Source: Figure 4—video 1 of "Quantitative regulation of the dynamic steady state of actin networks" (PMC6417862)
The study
The authors grow flat, lamellipodium-like actin networks from purified proteins, without cells, on glass micropatterned with a nucleation-promoting factor (human WASp-pVCA). They combine imaging with mathematical models to study how actin density, ADF/Cofilin concentration and network width affect the network.

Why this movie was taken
It puts a simulation (left) beside a measured network (right). Right: fluorescence of Alexa-568-labelled actin (red) in a network 90 µm wide, with 200 nM ADF/Cofilin, in a mix with Arp2/3 complex, capping protein and profilin; ADF/Cofilin is not shown. Left: a 2D lattice of nodes (branch or crosslink points) and edges (actin filament arrays), with red for actin density; rows are added at the leading edge and nodes are removed at random, at a rate that depends on local actin density. Model width and growth speed match the experiment. Growth appears to start from the top edge (inferred). Left axes are probably in µm. Frame interval and elapsed time are not stated.

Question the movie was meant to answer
How do the shape, extent and actin density of the network change over time with ADF/Cofilin present, and how closely does the model resemble the experiment?

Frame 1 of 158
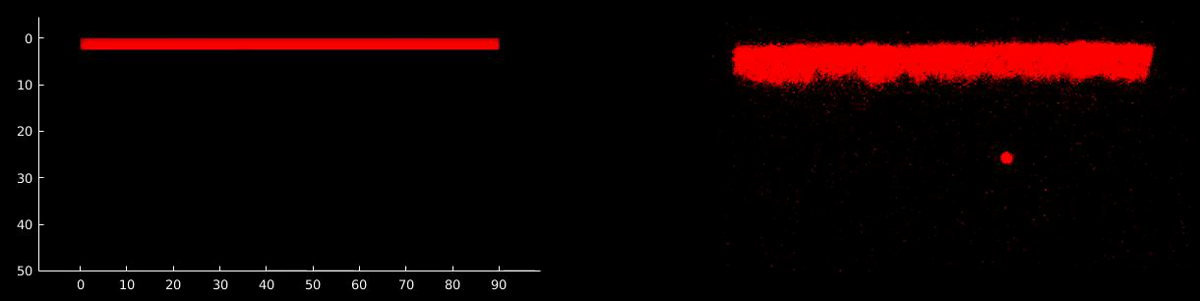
Branched actin is assembling along a 90 µm strip of glass-bound WASp-pVCA, which activates Arp2/3 complex to nucleate daughter filaments on the sides of existing ones. In such mixtures, profilin-actin feeds barbed ends near the strip while capping protein soon stops each filament, keeping branches short and dense. New actin inserts at the strip and pushes older network away, so distance from this leading edge approximates filament age. ADF/Cofilin, unlabelled here, is known to bind ageing ADP-actin, then sever filaments and loosen branches. The test is whether assembly at the front and disassembly behind it set the network's length and density, and whether random, density-dependent node removal in the lattice model can reproduce that.

The measured network is already a continuous band about 7–8 µm deep across the pattern, so nucleation has started along the whole strip. Its rear margin is uneven, probably from unequal early growth rather than disassembly, though one frame cannot decide. The near-saturated display hides any internal density gradient. The isolated bright spot beyond the rear is probably an actin aggregate. The simulated network is thinner, about 2–3 µm, with a straight rear and empty space behind, so the two do not start at equal length.

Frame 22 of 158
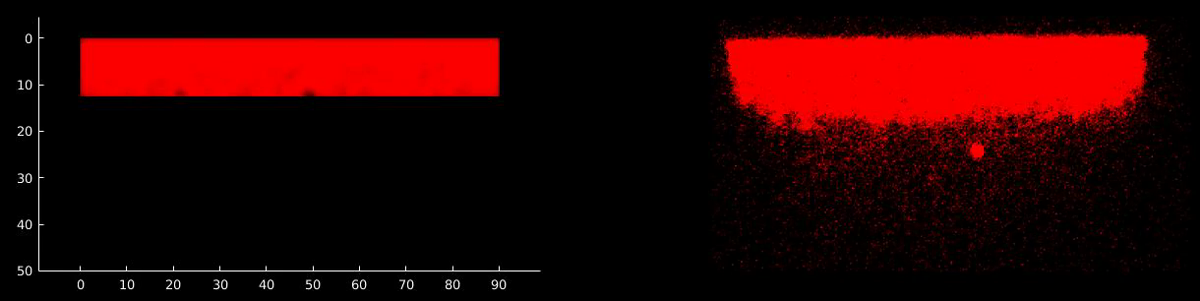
Assembly at the WASp-pVCA strip is still outpacing disassembly, so the measured network has lengthened steadily from about 8 to 18–19 µm at its middle. The simulated network gained a similar 10 µm, as expected from the matched growth speed, and so keeps its initial deficit.

The oldest actin is now loosening. Behind the measured rear, a sparse actin haze has thickened, densest behind the middle. It is probably severed fragments or loosened network made by ADF/Cofilin: in the same study's 90 µm networks grown without ADF/Cofilin, almost no actin signal lies behind the rear, whereas networks grown with it show a similar haze. The rear corners, square at first, have rounded, leaving the flanks at about 14–15 µm. Without ADF/Cofilin the flanks stay as long as the centre, so slower growth at the strip's ends is an unlikely cause. ADF/Cofilin probably acts sooner along the exposed sides, where labelled companion networks appear to carry more of it per actin than at their centre.

In the model, random node removal has opened faint low-density patches, the darkest at the rear, where nodes have been exposed longest. Its rear remains straight and uneroded. The bright spot moves or disappears between frames without following network growth, so it is probably a free aggregate.

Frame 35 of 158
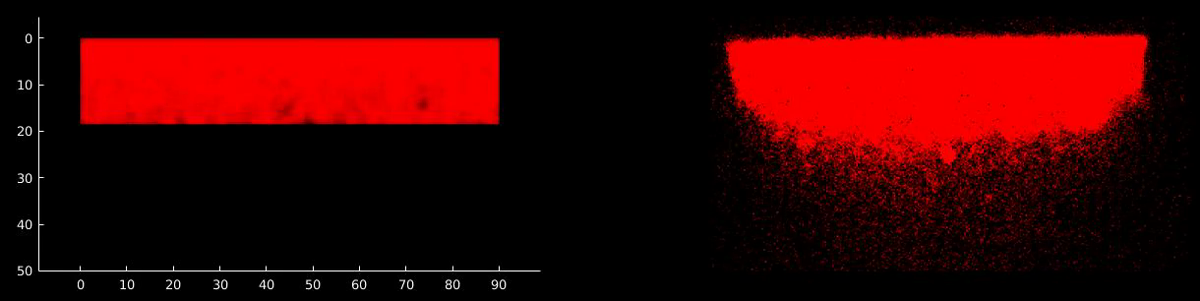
Disassembly has begun to offset assembly in the measured network, most clearly along its sides. The densest actin at the middle gained only 4–5 µm, reaching 21–23 µm, while the simulated network gained about 6 µm, reaching 18–19 µm. Sparser actin immediately behind it advanced 7–8 µm over the same interval, so the rear is probably softening into a broad, loosened margin rather than being cleanly removed. Slower assembly could still account for part of the lag.

The outermost flanks remain near 14 µm deep, so the network is tapering. New actin still fills both ends of the strip, and comparable networks without ADF/Cofilin do not taper, so this near-stall is probably local loss balancing growth, perhaps because ADF/Cofilin reaches the sides first. The haze behind has thickened and reaches farther back, consistent with severed, loosened actin.

In the model, sparse patches travel rearward with the growing lattice, and some darken as they age, so node loss accumulates in the same material. This loss has not yet disconnected any lattice, leaving the simulated rear straight and its corners square.

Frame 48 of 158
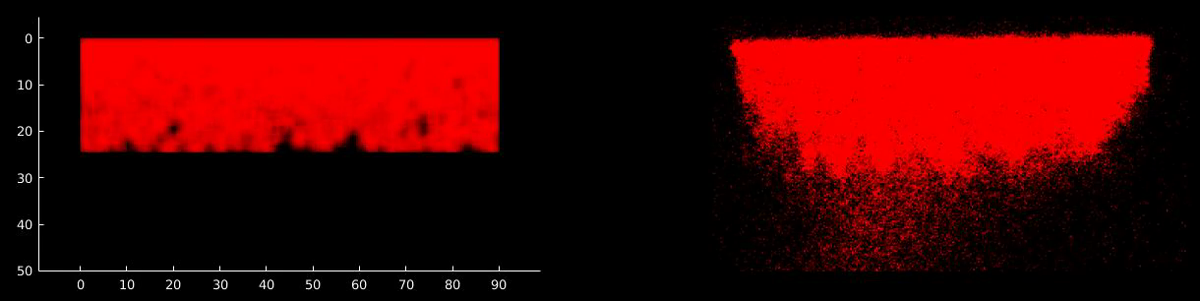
Assembly still outpaces disassembly through the middle of the measured network, but not by the full growth rate. Dense actin there reaches about 27–30 µm, roughly 4 µm farther than before, while the simulated network advanced nearly 6 µm to 24 µm. The measured lead therefore keeps shrinking, as expected if the dense rear is losing actin, although slower assembly would do the same.

Loss is clearer at the margins, and uneven between the sides. The dense left flank has shortened to about 12 µm while the right has lengthened to about 17 µm. The rear has become ragged, with dense tongues separated by sparse notches, suggesting that ageing actin is being lost unevenly. The haze has thinned behind the flanks but thickened behind the middle, off-centre. This favours loosened network actin over filaments formed uniformly in solution, though severing itself is not visible.

In the model, local node loss now opens gaps at the rear, where the lattice is oldest, while younger holes darken as growth carries them rearward. This reproduces the patchy erosion, but not the measured taper: the simulated sides remain straight.

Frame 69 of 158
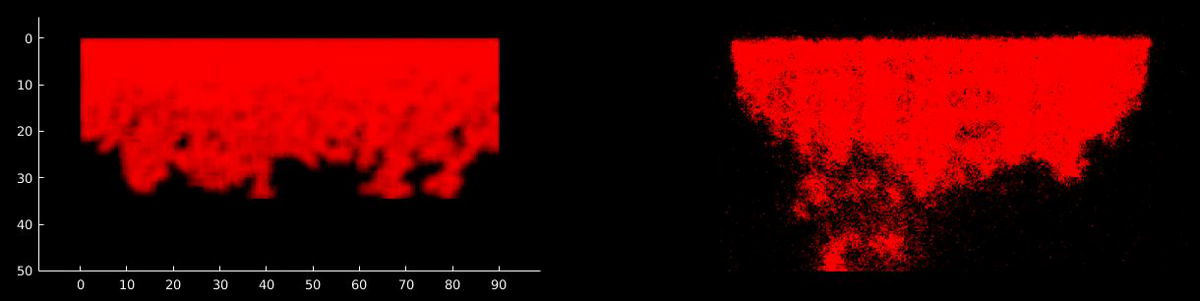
Disassembly has moved from thinning the rear to removing whole pieces of it. In the measured network, the actin left of the middle first became clumpy. Bright clumps about 45–50 µm from the strip are now separated from the main body by sparse actin, and the dense rear there has receded to about 23–25 µm. Just right of the middle, a ragged tongue that had reached beyond 40 µm has also gone. The rest of the rear now lies near 27–33 µm. ADF/Cofilin severing and debranching have probably cut enough connections to release network fragments, although thin links below display brightness could remain. Small sparse patches inside the body suggest that thinning now reaches younger actin.

The lattice shows the same logic: gaps flanking a central block widened, the block vanished, and the corners broke away. The remaining notches then moved rearward with growth, so loss comes in bursts. Surviving tongues reach about 34 µm. Corner loss now partly reproduces the measured taper, but the sides nearer the strip remain straight.

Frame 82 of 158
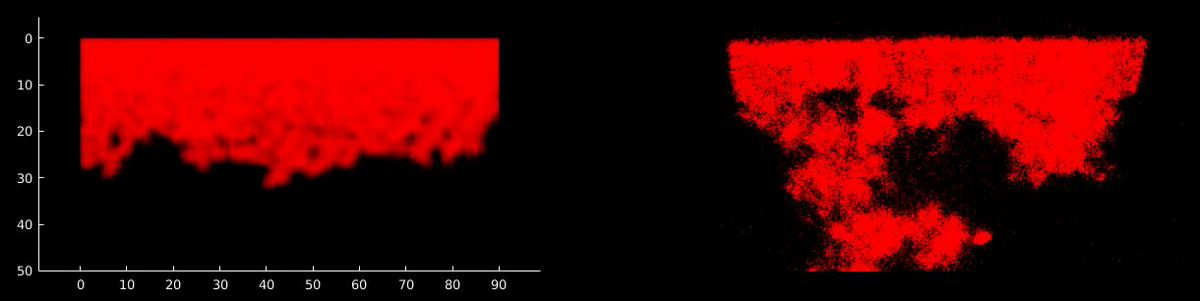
Disassembly is now cutting the measured network from within, so actin leaves as large pieces. The clumps behind the rear first vanished from view, supporting release, while growth carried the middle tongue back to about 40 µm. Sparse patches inside the body then deepened into holes, the youngest drifting rearward from about 8 to 12–14 µm with the growing actin. Near the middle, holes at about 17–20 µm joined into a gap opening to the rear. Dense actin behind it now lies about 37–50 µm from the strip, apparently still linked through the left limb. It moved farther than growth could push it, so it probably swung or drifted after ADF/Cofilin severing and debranching cut its connections, although flow in the chamber could contribute: a free aggregate shifted by a similar distance over the same step.

The lattice shed several rear tongues on both sides almost at once, then more of its left rear; its margin has receded from about 31–34 to mostly 22–29 µm. Both systems now alternate growth with abrupt loss, but the measured breaks are larger and begin deeper. The assembling edge persists throughout.

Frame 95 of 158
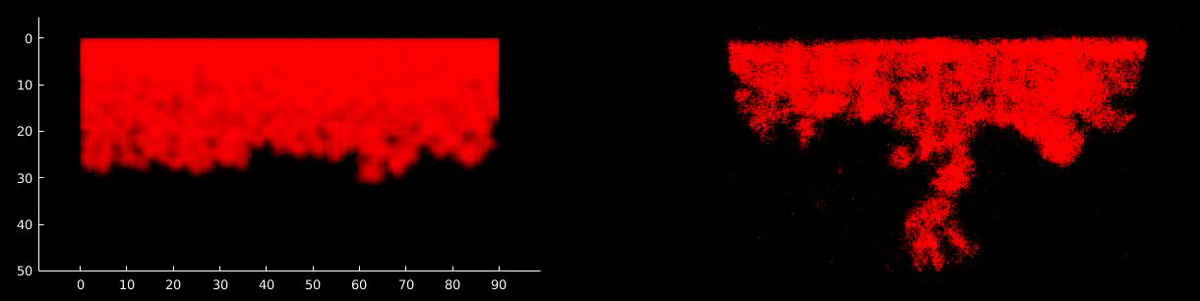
The measured network is now shedding actin faster than the WASp-pVCA strip replaces it. The large rear piece left first, with most of its left limb, so any link there did not hold. The youngest holes then joined into a bay opening to the rear, its front edge moving from about 11 to 17 µm at growth pace. A clump hanging in this bay moved back about two and a half times as fast, lost its neck and vanished. That is expected if ADF/Cofilin severing and debranching cut its last tethers, after which thermal motion or flow could carry it off.

The right tongue meanwhile grew to about 36 µm, opened an internal slit, then shortened to 27 µm between one image and the next. In that same step a streamer reaching 50 µm appeared behind the middle; it is probably that lost piece, swung sideways and still snagged. The flanks survived and grew to about 20 µm, so the taper has weakened.

The simulated network lost small tongues and regrew, holding near 23–31 µm: a fluctuating steady length. The measured body, mostly 17–20 µm, swings more, perhaps because real fragments leave as large connected pieces.

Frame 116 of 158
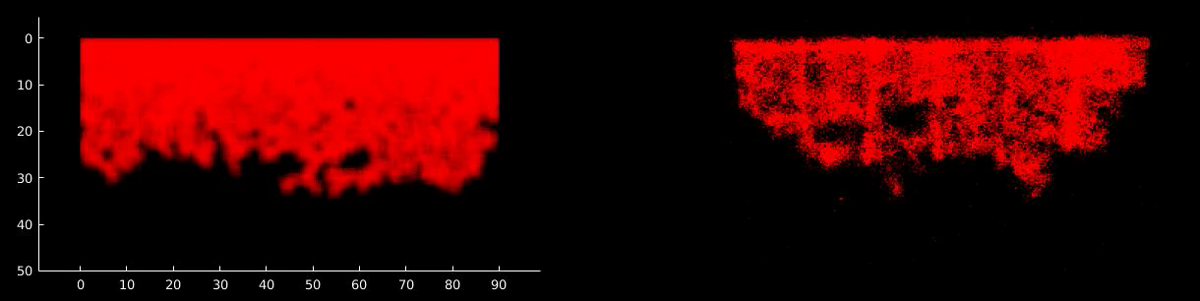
Assembly is rebuilding the measured body after the earlier shedding. Breakage, probably by ADF/Cofilin, continues but now mainly removes rear tongues. The outer part of the snagged streamer broke away first, while its base survived as a middle tongue. Growth carried this tongue to about 38 µm before it narrowed at its neck and fragmented. The right tongue reached a similar length before abruptly disappearing. With less removed elsewhere, the main rear margin recovered from about 17–20 to 23–27 µm, less than uninterrupted growth would give.

The flanks lost their outer rear pieces early, so the taper has returned. A hole opened near 11–12 µm and moved to about 17 µm at growth pace, then a second appeared beside it near 21 µm. They lie at nearly the same positions along the strip as the holes that preceded the large break, so these places may be repeatedly weak. The speckled look rises and falls across the whole network between images, even in the newest actin, so it is not evidence of wider thinning.

The lattice lost a corner and part of its rear while an internal hole enlarged and travelled rearward. Both systems now fluctuate around similar lengths, but the simulated sides remain straighter.

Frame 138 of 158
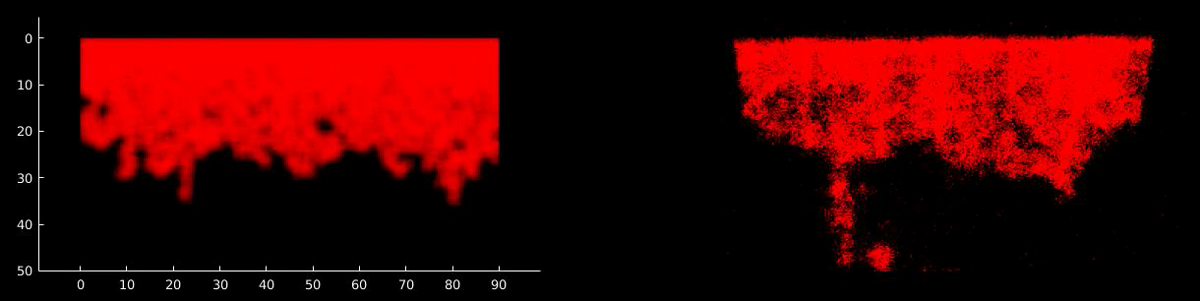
The two holes flagged earlier did become the next break: loss, probably by ADF/Cofilin, is cutting the network through its weak spots. Both holes enlarged while growth carried them rearward, then the dense actin strut between them gave way. The merged gap left a bridge of older actin hanging behind it, which broke into clumps about 35–48 µm from the strip. A streamer then appeared from the left rear margin, reaching nearly 50 µm. It is probably part of this bridge, swung around a remaining tether.

The main rear now lies mostly near 22–30 µm, so assembly is keeping pace despite the large loss. To the right, actin hung as a limb reaching 40 µm, nearer the middle than the previous right tongue, and was then lost; a tongue has since regrown on the right, and the flanks lengthened to about 17–20 µm. Sparse actin on the left has moved rearward with growth to about 10–17 µm and may mark another weak zone.

The lattice also lost both rear corners and the piece behind its enlarged hole, then regrew to about 22–30 µm, with tongues near 35 µm. It reproduces rupture at holes, but not the swinging of tethered pieces.

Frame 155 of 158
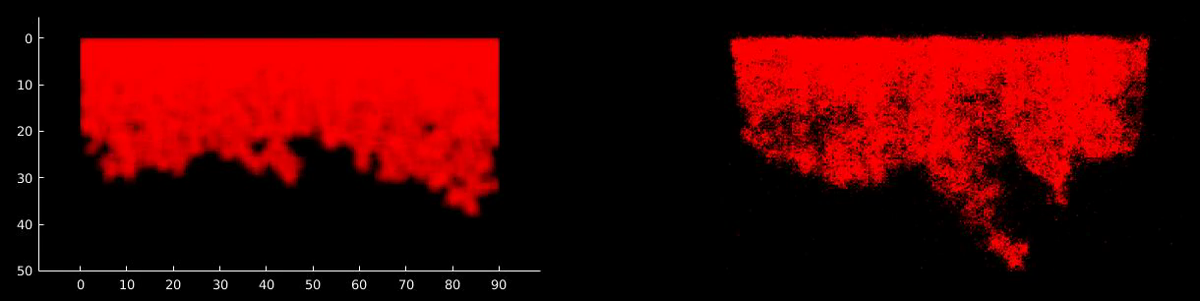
The measured network is breaking at another weak spot, and this time the steps can be followed. Behind a hole beside the right tongue, older actin formed a bridge to the middle. As the hole widened, the bridge bowed rearward from about 33 to 37 µm, faster than growth alone would carry it. It then parted from the tongue and swung back, still hanging from the middle and reaching nearly 50 µm. ADF/Cofilin severing and debranching probably cut its weaker end; this supports my reading of earlier streamers as swung, tethered pieces. The previous streamer broke away first, its last visible clump drifting off.

Assembly continues to replace the losses: the left rear reached about 32 µm and the right flank 25 µm. The sparse left zone moved rearward without rupturing, so thinning does not lead to immediate breakage.

In the lattice, the travelling hole also opened to the rear and the middle receded to about 21 µm, while the right tongue grew to 38 µm. It captures the balance of growth and rupture, but not bending or swinging.

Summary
Arp2/3 complex, activated by WASp-pVCA on the strip, continually builds branched actin at the leading edge, pushing older actin rearward. Capping protein is known to keep such branches short, and ADF/Cofilin to sever and debranch ageing actin. Real time is not given, and both panels refresh only every 4–5 frames, so steps between images are unseen. Companion networks with ADF/Cofilin and a clock grow about 0.8 µm per minute; at that speed this movie would span roughly 1.5 h.

From frames 1 to 35, assembly dominated: the measured network lengthened from about 8 to 21–23 µm at roughly 0.4–0.5 µm per frame, while its flanks stalled and haze gathered behind. By frames 48–69 the rear was ragged and clumps were separating. By frame 82, internal holes had merged and large pieces were leaving; by frame 95 the body had shrunk to mostly 17–20 µm. From frame 95 to the end, growth and rupture alternated, with the main rear mostly near 20–32 µm. The leading edge persisted, and holes still drifted rearward at growth pace late on, so loss rather than failed assembly probably limits length. The lattice likewise grew, developed holes and then fluctuated around 22–31 µm.

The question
The movie answers it partly. The measured network grows as a dense band (frames 1–35), tapers, becomes patchy, then fluctuates in length through abrupt fragment loss (frames 69–155). The model closely matches growth speed, typical length, rearward-travelling sparse patches and rupture into a ragged rear (compare frames 82, 116 and 155). It misses the early haze and strong taper, the deeper, larger breaks and the swinging of tethered pieces.

Actin density is judged only coarsely: the display is near saturation and brightness flickers between images. ADF/Cofilin is unlabelled here, but the study's 90 µm networks without it stay square-cornered and haze-free out to nearly 60 µm, so taper, haze and breakage probably depend on it. One run of each cannot test the model statistically, and the plateau length may not be general: companion 90 µm networks with 200 nM ADF/Cofilin tapered but were about 55–60 µm long after an hour and still lengthening.

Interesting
1. Detached bridges probably swing while still tethered (frames 138–155), so ageing actin may keep mechanical connections after much of it has thinned. The swing itself falls between images, and flow could drive it; a narrower companion network also tilts while attached. Image faster, track tracer beads, and vary crosslinking.

2. Holes open about 8–12 µm from the strip, drift at growth pace (frames 73–125) and recur near the same positions along it. The youngest actin also keeps the same sparse and dense lanes throughout the second half, and one recurrent hole lies in a sparse lane. Uneven nucleation therefore probably seeds weak spots, with cooperative ADF/Cofilin binding possibly deepening them; a sparse zone on the left did not rupture by frame 155. Image labelled ADF/Cofilin and WASp-pVCA together, and pattern sparse gaps deliberately.

3. The flanks are shorter than the centre from about frame 22. Weaker assembly at strip ends is unlikely, because flanks without ADF/Cofilin match the centre. Labelled companion networks appear to carry more ADF/Cofilin per actin at their sides and rear, favouring side entry with a partly depleted interior, though glow around the network could exaggerate this. Map labelled ADF/Cofilin across strips of different width, and photobleach marks to measure flank growth.

